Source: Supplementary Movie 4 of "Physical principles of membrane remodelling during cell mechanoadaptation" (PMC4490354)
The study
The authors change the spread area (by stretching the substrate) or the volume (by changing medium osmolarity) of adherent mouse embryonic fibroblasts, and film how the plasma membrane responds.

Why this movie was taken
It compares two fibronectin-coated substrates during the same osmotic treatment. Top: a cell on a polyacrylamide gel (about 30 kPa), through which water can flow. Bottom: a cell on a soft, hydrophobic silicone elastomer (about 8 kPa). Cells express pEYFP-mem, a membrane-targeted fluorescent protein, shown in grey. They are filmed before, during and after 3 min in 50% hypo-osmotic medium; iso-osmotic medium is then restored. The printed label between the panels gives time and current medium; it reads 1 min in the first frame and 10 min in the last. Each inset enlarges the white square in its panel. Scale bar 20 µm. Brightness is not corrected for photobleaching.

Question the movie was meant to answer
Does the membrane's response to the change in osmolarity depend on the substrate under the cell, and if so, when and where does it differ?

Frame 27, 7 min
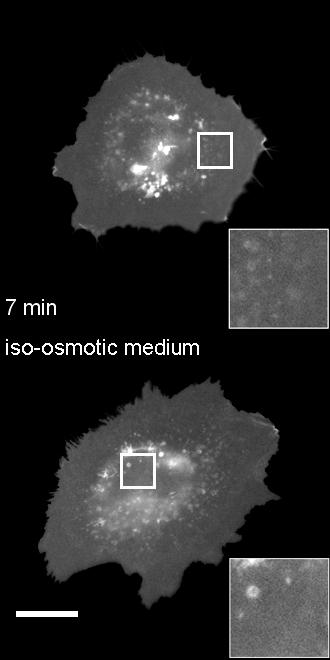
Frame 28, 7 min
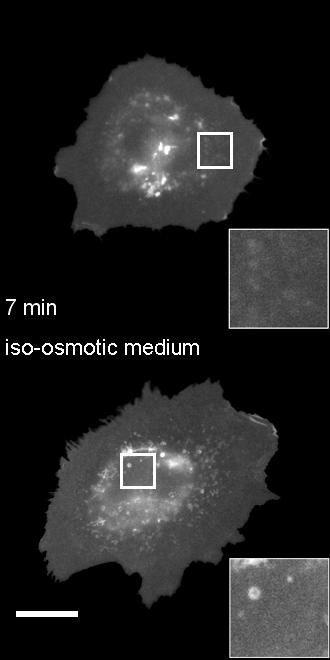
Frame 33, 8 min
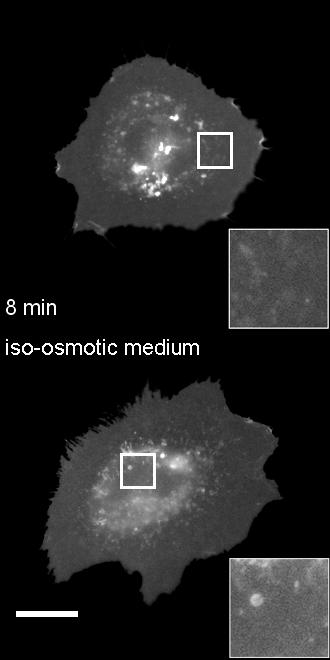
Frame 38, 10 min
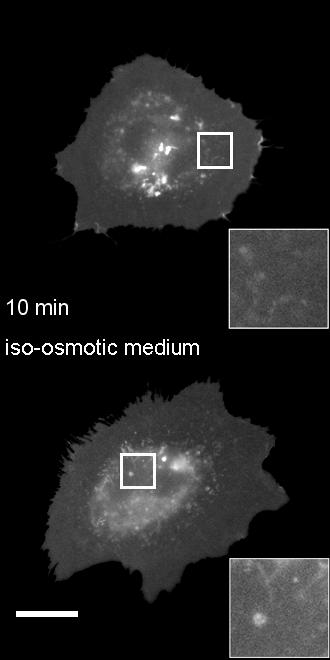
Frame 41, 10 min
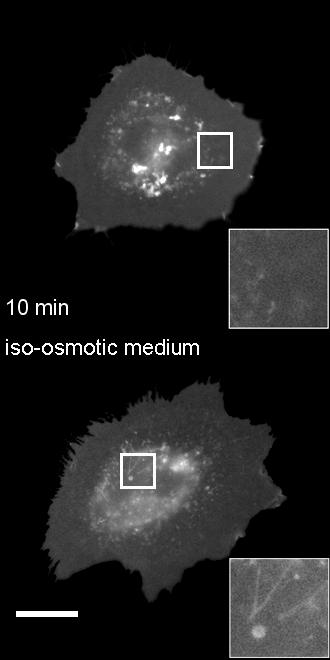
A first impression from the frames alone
Delayed tubule-like threads grow from the side of a pocket remnant, and their meeting point follows the round body. Frames: short rods appear near the top of the box from about frame 31, become thin lines by about frame 36, and by frame 41 form straight threads meeting at a point near the small round body. They appear on the side where a comb-like pEYFP-mem cluster persists after pockets collapsed there. Established: straight, converging membrane threads usually mean tubes under tension, drawn by motors or by a moving attachment. Inference: the threads may be a late stage of membrane recovery, in which residual pocket membrane is drawn out as tubules minutes after the visible pockets are gone. Their connection to the remnant or the round body is not established.

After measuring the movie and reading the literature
Thin membrane threads appear after osmotic pockets collapse
In one of five fibroblasts whose water-filled pockets collapsed, a few thin straight membrane threads were drawn out near a bright leftover patch about five minutes later, but nothing in the films shows that the pockets caused them or what pulls them.

When iso-osmotic medium returns, water trapped under the cell on silicone lifts the membrane into pockets that collapse within about two minutes. Minutes later thin threads appear near the leftover membrane. The tests that would show what they are (microtubule label, surface quencher, depth, unshocked cells) cannot be run on these films, and repetition came out against: threads were seen in one of five pocket-forming cells.

In that cell they are real. A search for the best line anywhere in the box gives 12.1 and 11.6% in frames 40-41, against at most 3.8% in sampled frames up to 29. Lines are 3.5 to 6.3 µm long and near the optical limit in width, and the surroundings hardly drift. Frames 38-39 score no higher than occasional frames in other cells, so there the claim rests on the visible V.

The reader's sequence needs correcting in part. The clearest rod of frames 32-35 is the dot left by a collapsed pocket, which rounds up again and stays separate. Yet line scores already rise from frame 31, so an early faint start is not excluded. The round body keeps its size and travels for about 4.5 minutes before the clear threads. The tip nears it but swings from one side to the other, with at most a faint bridge at the end.

The likeliest explanation is tubules drawn by motors from the perinuclear cluster, most probably ordinary traffic. The apex moves about 0.08-0.12 µm/s, the order reported for motor-drawn tubes. Tube nature, motor and source are inferred. The cluster was bright before the pockets formed, and endocytosis after this shock rises even on gel, without pockets. Surface folds along actin remain possible.

The other boxes lie elsewhere, so their negative is weak. The gel cell's mottled texture prevents a fair comparison, so nothing here bears on substrate dependence.

The paper's printed images of this cell stop at the ring stage. Figures 2, 5 and 7 and Supplementary Figures 3, 6, 7 and 9 show no such threads; Supplementary Figures 4 and 8 were read only as legends. The paper does report tubules after large stretch. Nearest elsewhere are macrophage cups that shrink into Rab10 tubules on microtubules. What remains new is one episode in one fibroblast. Longer filming of shocked and unshocked cells with a microtubule label would decide it.

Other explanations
Shares add to 100% with the 60% above.
1. Folds or ruffles of the cell surface along actin fibres: 20%. For: straight directions; widefield gives no height. Against: V apex moves more than 1 µm in a frame.
2. The round body tows the threads: 10%. For: both move down-left in 40-41; weak signal in the gap. Against: body moved alone for about 4.5 min, sideways offset swings from +12 to -8 px, gap nearly empty in 38.
3. Passive area-storing tubule of the paper's model: 5%. Against: the paper ties long tubules to stretch release of 12% or more, within minutes of release, not to late recovery from a 50% shock.
4. Noise, focus, drift or compression: 5%. For: scores in 38-39 overlap single frames elsewhere. Against: frames 40-41 exceed every sampled frame of this and the other boxes except ring-bearing ones; body diameter steady; little drift.

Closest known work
Nearest opened: PMC8203412 (passages read). Unclosed macropinosome cups shrink and become Rab10 tubules that travel along microtubules to the perinuclear area, also filmed at 15 s. Differs: macrophages, optogenetic Rac1, tubule seen leaving the cup itself. What is left as new: only that similar-looking threads occur in one fibroblast after an osmotic cycle.
- PMC4490354 (source, opened): passive stretch-release tubules, and reservoirs growing into tubules. Differs: not after osmotic pockets.
- PMC6181995 (opened, passages): same osmotic return raises CLIC/GEEC endocytosis, with larger and more endosomes, pockets not needed. Differs: no long threads in passages read.
- PMC5576516 (opened, passages): motors pull and cut endocytic tubes; similar speed scale. Differs: toxin cargo.
- PMC7725609 (opened, passages): tubular endocytosis in wound repair.
- PMC10569792 (opened, passages): evaginations after stretch; not the same.
- PMC5358338, PMC7673730: abstract openings only; low-tension Rab8/GRAF1 turnover, osmotic endolysosome tubulation.

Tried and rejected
- Sato ridge fraction: rose from 0.06-0.12 to 0.17 but is affected by rings and blobs.
- Oriented line detector with fixed threshold: 0-18 pixels in frames 1-17, 214-514 in 38-41, but 14-156 in ring frames 19-21 and 46-231 throughout the gel box (47 at its lowest before the shock, mottled texture), so not usable to compare substrates.
- Hand-placed segments are selected on the lines; backed by the unbiased search, which supports only 40-41 strongly. One of six segments has a contaminated later null (41L, body path).
- 'Rods become threads': rejected for the clearest rod only; fainter short lines from 31 remain possible.
- Rigid link of apex to body: rejected; thin bridge open.
- Template shift of the second thread (3, 4 px) moves opposite in column to its tip by eye; probably locks on its fork, not used.
- Stage drift: rejected.

